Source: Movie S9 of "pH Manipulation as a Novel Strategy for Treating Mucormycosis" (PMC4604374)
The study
The authors expose spores of Mucorales fungi, which cause mucormycosis, to different concentrations of acetic acid and to other acids, and test germination, growth, survival and intracellular pH.

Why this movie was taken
Movies S6 to S9 belong to the experiment on spores that had already germinated. Filamentously growing fungal cells were followed by time-lapse microscopy and then exposed to different acetic acid concentrations. Which concentration this file shows, or whether it is the untreated control, is not stated; nor are the species (Rhizopus microsporus is named for the related non-germinated series), the medium or the moment of acid addition. It is a single greyscale panel with no fluorescent marker, taken on a Nikon Eclipse Ti with a 20× long-working-distance objective. The printed clock runs from 0 to 705 min. No scale bar is visible in the supplied frames.

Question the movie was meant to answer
Does a fungal spore that has already germinated continue to grow under the acetic acid condition filmed, and if so, how?

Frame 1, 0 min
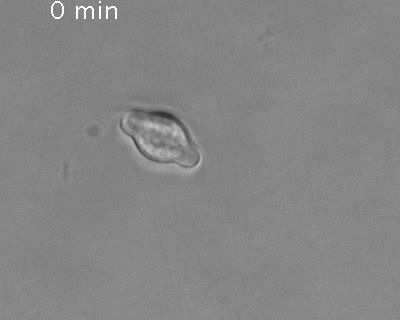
This is a single germinated Mucorales spore, already past dormancy and swelling and just starting to become a filament. Two short, blunt germ tubes have emerged from opposite ends of the swollen spore body, so the cell has set up two sites of polarised growth. In these fungi generally, vesicles carry membrane and wall-building enzymes (for chitin and chitosan, among others) to the tube apex, where turgor pushes out the soft new wall. The tube then lengthens into a hypha with few cross-walls, in which many nuclei share one cytoplasm.

The experiment tests whether that growth survives acetic acid. Undissociated acid crosses the plasma membrane and releases protons in the near-neutral cytosol. The cell must spend ATP on proton pumping to hold its pH, and it may stop growing or die if it cannot. The dose here is unknown and could be zero.

The cell now looks structurally intact: its outline is smooth and unbroken, and the spore body is filled with granular contents, probably organelles, vacuoles and reserves, while the tube ends look more uniform. Both tubes are shorter than the spore body, so outgrowth is at an early stage. One frame cannot show whether the tips are extending or already arrested, or whether the cell is alive.

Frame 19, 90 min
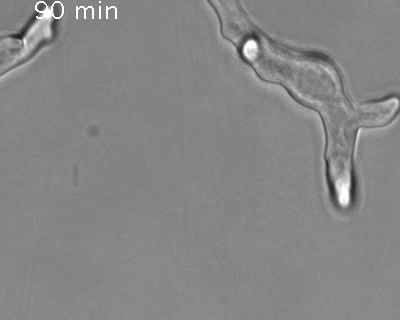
The germling is alive and growing by tip extension, which settles the doubt left at 0 min. Both germ tubes lengthen without pause: between 5 and 60 min the tip-to-tip length rises from about two to three spore widths and the projected area nearly doubles, while the spore body hardly widens. New wall is thus being laid down at the tips rather than over the whole cell. The lower tube now exceeds the spore body in length, and the opposite one has grown out of view by 65 min. The cell has also set up new growth sites. A small bulge on the flank of the lower tube at 40 min is a clear lateral branch by 60 min and keeps elongating, while the parent tip continues. A bright spot that appears on the upper tube at 70 min and stays at the same place is probably another branch, rising out of the focal plane; the bright lower tip is probably curving out of it too. Supplying several apices implies ample turgor, wall synthesis and vesicle delivery.

Inside the spore body, a rounded compartment is visible from about 5 min, once the cell has turned, and looks stretched after 70 min; it may be a vacuole. A second hypha enters the field from 65 min.

Any acid present so far is not stopping growth, and the cytoplasm keeps its fine texture, but acid may be absent or not yet added.

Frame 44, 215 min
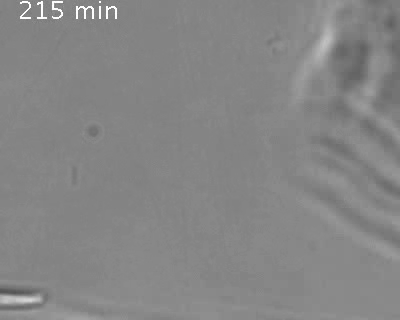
Up to 165 min the fungus is still branched and structurally sound, and until about 150 min its tips visibly multiply. The first germling's upper tube, its blunt apex back in view by 105 min, carries a small flank bulge that is a longer stub at 130 min. The second germling extends its lower tube, which starts its own lateral bud by about 120 min, and by 150 min branched hyphae cross at several depths. Turgor and wall synthesis were therefore sufficient.

At 155–160 min a wide trunk hypha shows a complete cross-wall, with rounded cytoplasm or vacuole margins facing it on either side. Mucorales hyphae are mostly undivided, so the wall probably seals off an older, vacuolating part of the trunk; it may have formed before it came into view.

Whole germlings also shift and turn, which walled cells cannot do by themselves; the second hypha noted earlier was therefore probably carried into view at least partly by drift, not only by growth. The mycelium moves a long way between 150 and 155 min, slides further sideways from 160 to 165 min, and is gone by 170 min with no wall remnants, which argues for displacement rather than lysis. Hyphae also leave view at other times in two sister movies, so drift of a growing, loosely attached mat explains this better than a flush of acid or medium. At 215 min a hyphal end and blurred hyphae arrive; they cannot be matched to the earlier cells.

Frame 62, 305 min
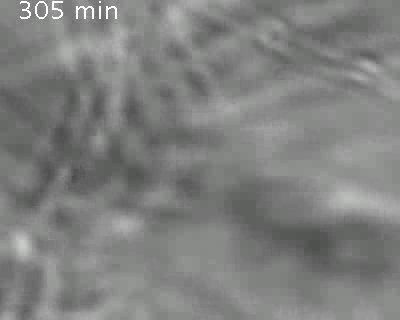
The fungus is now a dense, three-dimensional mycelium, so growth probably continued after 150 min. At 230 min long, smooth-walled hyphae cross the field above or below many blurred ones. At 245 min a wide hypha with granular contents lies near a thinner one with a short, bent side branch. From 275 min overlapping hyphae occupy much of the view at several depths, and at 305 min most are too far out of focus to trace.

So much hyphal material is hard to explain by moving the few germlings seen earlier; repeated branching, which adds growing tips, would account for it. The mat drifts as connected pieces: the same arched hypha is recognisable from 260 to 270 min and the same crowded knot from 280 to about 300 min, each sliding between views while its shape is largely kept. This shows that the hyphae are joined or entangled, but a floating mat from nearby could have drifted in. No tip is clearly seen extending, so rate and current viability remain unknown.

The intact outlines at 230–260 min show no collapse or widespread lysis. If acid was present during this build-up, it probably did not fully block growth, but a control would look the same.

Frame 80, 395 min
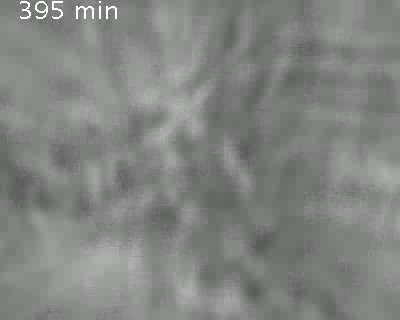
The fungus remains a dense, mobile mycelial mat, but this interval gives no clean evidence that it is still growing. Between 320 and 335 min, the broad arrangement of oblique and near-parallel hyphae looks similar, so part of the tangle may have stayed in view while shifting in position and depth. By 350 min, a crowded mass borders nearly open medium. At 365 min, many hyphae converge on a knot, as expected where branches spread from a shared centre, although overlapping filaments could look the same. By 395 min, the mat fills the view again but is too far out of focus to trace.

Such rapid rearrangement points to drifting or folding of the whole mat, probably held together by branching and entanglement. Coverage therefore cannot measure biomass. The filaments resolved at 320–365 min show no obvious wholesale breakdown, but walls can outlast dead cytoplasm, so neither viability nor acid tolerance can be judged here.

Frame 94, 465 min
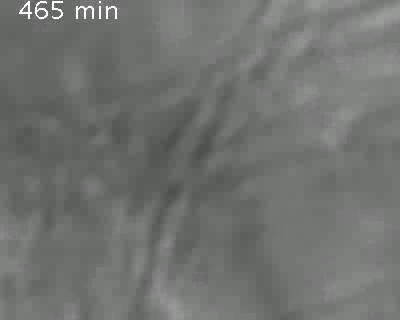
The mycelium persists as a thick, mobile network, but its growth still cannot be measured. At 405 and 420 min hyphae converge on crowded knots, possibly branching centres or simply crossing points. Between 420 and 440 min long hyphae run side by side in loose bundles across much of the view, and another crosses them at a different depth at 430 min. Such long filaments are the product of sustained tip extension, but when that growth occurred is unknown. Their alignment could reflect growth in a shared direction, or the mat being pulled taut as it drifts.

The arrangement is replaced within 10 to 15 minutes, again pointing to movement of the whole mat. By 465 min only a blurred oblique bundle and fainter strands remain, so the lost detail is defocus, not evidence of lysis.

The clearer hyphae at 420–440 min look continuous, without obvious collapse or fragmentation. With no identifiable tip advancing and no cytoplasmic movement resolved, current viability and any acid effect stay open.

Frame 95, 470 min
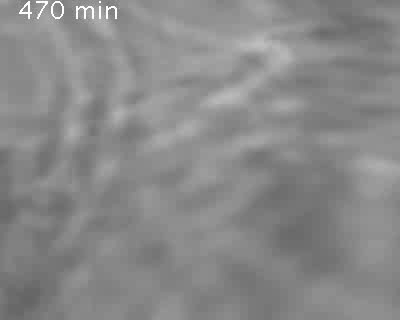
The mycelium is being moved rather than remodelled: within five minutes the oblique hyphal bundle seen at 465 min gives way to a different arrangement. Blurred, gently curving strands now lie on one side, and others fan across the field in a shallower direction. Growth cannot explain this, because hyphae extend at their tips while the older wall behind stays fixed in place. Earlier in this movie the first germling's two tubes together gained only about a tenth of the spore body's width in five minutes. A floating mat that drifts, rotates or folds, bringing another part or depth into view, fits better, and this shortens the 10 to 15 minutes given earlier for such a replacement.

The strands still look like elongated filaments, but they are too defocused to show walls, cytoplasm or tips. The paler background could reflect less hyphal material in the light path or an illumination change, so it is not evidence of lysis. Growth, viability and any acid effect remain undecided.

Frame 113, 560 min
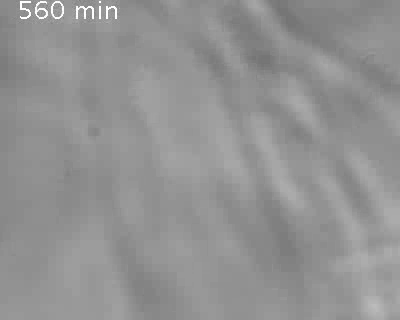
The mycelium keeps its branched architecture while the mat goes on shifting, and at 515 min one piece lies in focus well enough to show how it was built. A wide hypha forks there into two arms, one sharp and one rising or sinking out of the focal plane, and a thinner, curved side branch appears to leave the trunk below the fork. The arms seem to merge with the trunk rather than pass over it, so this is probably true branching. That supports the earlier inference that new apices, and not only crossing filaments, made the network dense and three-dimensional.

The trunk's outline is smooth and continuous, with no collapse or rupture, although intact walls do not prove living cytoplasm.

This fork is absent at 500 min and gone again by 530 min, so it was carried through the view; when it formed is unknown. By 560 min only blurred, roughly parallel hyphae remain. With no tip followed over time, current growth and any acid effect are still undecided.

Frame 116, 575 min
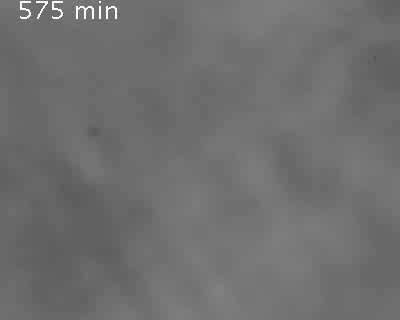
The mycelial mat keeps moving through the plane of focus, and by 575 min no single hypha can be resolved. At 565 min several long hyphae still run side by side, continuous across much of the view. Five minutes later only fragments of strands and broad patches remain, and then just diffuse shadows. The hyphae have probably moved out of focus, since walls that outlast the cytoplasm would hardly vanish in minutes, so this is not evidence of lysis.

The view also darkens by about a quarter between 560 and 575 min. A thicker or more tightly folded part of the mat above or below the focal plane is probably scattering more of the transmitted light, as accumulating hyphae would. In a sister movie whose germlings never spread, the field brightness stays constant throughout, which makes a lamp or exposure change less likely if both were imaged alike. Fifteen minutes is too fast for new growth alone, so the mat must largely have moved. Growth, viability and any acid effect stay unresolved.

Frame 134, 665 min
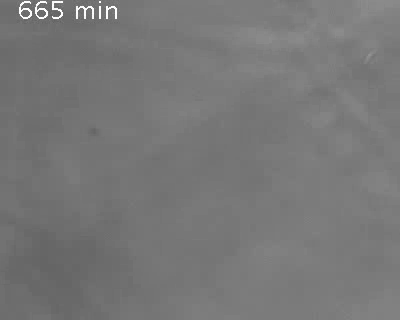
The mycelium is still actively growing: between 600 and 610 min a sharply focused hypha extends at its tip, and then it branches. At 600 min its narrow apex has only just reached a deeper hypha that it crosses; five minutes later it lies about one original spore width past the crossing, and at 610 min about two. A small bud appears on the flank of the same hypha at 610 min, well behind the tip, and is a short side branch at 615 min that goes on lengthening until 625 min. The pair drift together, but the distance from branch to crossing stays nearly constant from 610 to 625 min, so the hyphae are not sliding over each other and the advance is growth. This requires living cytoplasm, turgor and wall synthesis. The tip gains roughly one spore width every five minutes, about twenty times as fast as each young germ tube did; in filamentous fungi generally, an established mycelium can supply a tip from a long stretch of cytoplasm behind it.

From 630 to 665 min the remaining strands keep a similar layout while blurring, suggesting slower drift and defocus rather than lysis. The field recovers only part of its brightness after 575 min, so much of the shading, probably overlying mat, persists. Acid tolerance remains unproven because the dose is unknown.

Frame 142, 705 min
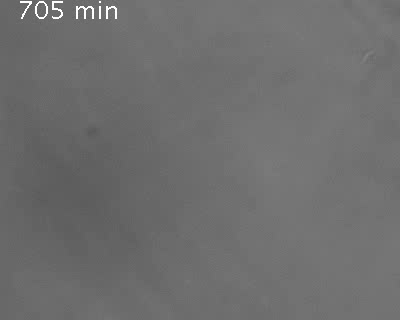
The mycelium has probably left the focal plane, so this interval shows no hypha in which growth could be judged. The few strands still traceable at 670–690 min fade gradually, and a broad, diffuse shadow, probably out-of-focus mat, shifts and spreads slowly over the 40 minutes. This extends the slower drift noted earlier. A small particle, of unknown identity, appears sharply and moves between 685 and 695 min, so this plane can still resolve objects; the hyphae are more likely above or below it than lysed. The whole field also dims steadily by nearly a tenth, with the strongest loss under the shadow. Added biomass in the light path would do this, but movement or defocus of the mat would look the same.

Taken together, the germling clearly extended and branched until about 150 min, the later dense network most likely reflects continued growth, and a hypha was still extending and branching at 600–625 min. In the condition filmed, the germinated fungus was therefore not stopped and formed a mycelium. Whether it overcame acid, or simply grew without an inhibitory dose, cannot be told here.

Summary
A Mucorales germling grows by delivering membrane and wall material to its apices, where turgor expands the soft new wall; each new apex can become a branch. At 0 min two short germ tubes had emerged from opposite ends of the swollen spore. Between 5 and 60 min the germling nearly doubled its projected area while its spore body hardly widened, and a flank bulge at 40 min became a clear branch by 60 min. More branches followed, and by 150 min hyphae crossed at several depths; a cross-wall was visible in a wide trunk at 155–160 min. By 170 min the germlings had drifted out of view. From about 230 min, and densely by 305 min, a mycelium filled the view, then drifted and folded repeatedly. True branching was visible at 515 min. At 600–610 min a hypha extended about one original spore width every five minutes, and it put out a side branch from 610 min. The film runs on to 1080 min. Between 750 and 785 min another tip crossed part of the field at about half a spore width every five minutes, while the wall behind it kept its position along the hypha. The field then darkened steadily to the end, probably as the mycelium thickened in the light path.

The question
Yes, for the condition filmed: the germinated fungus continued to grow, by polarised tip extension with lateral branching. This is directly visible at 0–150 min, 600–625 min and 750–785 min; the dense network at 230–305 min fits it but drift prevents tracking there. The movie alone does not name the dose. Sister movies on germinated spores suggest that it is low or zero. In one, germlings are coarsely granular from the start, shrink and never extend; in the next, cells become granular within about an hour and only some resume growth, after roughly two to three hours; in the third, growth resembles this one. If the files run from high to low dose, this is the lowest dose or the untreated control, which is an inference. Because the sister germlings look affected from the first minutes, acid was probably present from the start in those, and nothing here marks a later addition. Viability after about 785 min is not shown directly.

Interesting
1. Late tips advanced roughly ten to twenty times faster than each young germ tube. A long hypha may feed its tip with vesicles made over a large volume of cytoplasm. The difference in rate is measured; the cause is a guess. Labelling vesicles with FM4-64 and relating tip speed to the length of supplying hypha would test it.

2. A rounded compartment was visible in the spore body from about 5 min and looked stretched after 70 min. It could be a vacuole expanding as cytoplasm moves into the tubes, and the later cross-wall may seal off such emptied parts. Low to moderate confidence; vacuolar and wall dyes, with a pH-sensitive probe across acid doses, would help.

3. The growing mycelium detached and drifted here and in two sister movies, at different times, whereas non-growing germlings in another stayed nearly in place. Growth itself may push the mat off the surface, although convection acting on a larger body would look similar. A wider field and measured flow would separate them.

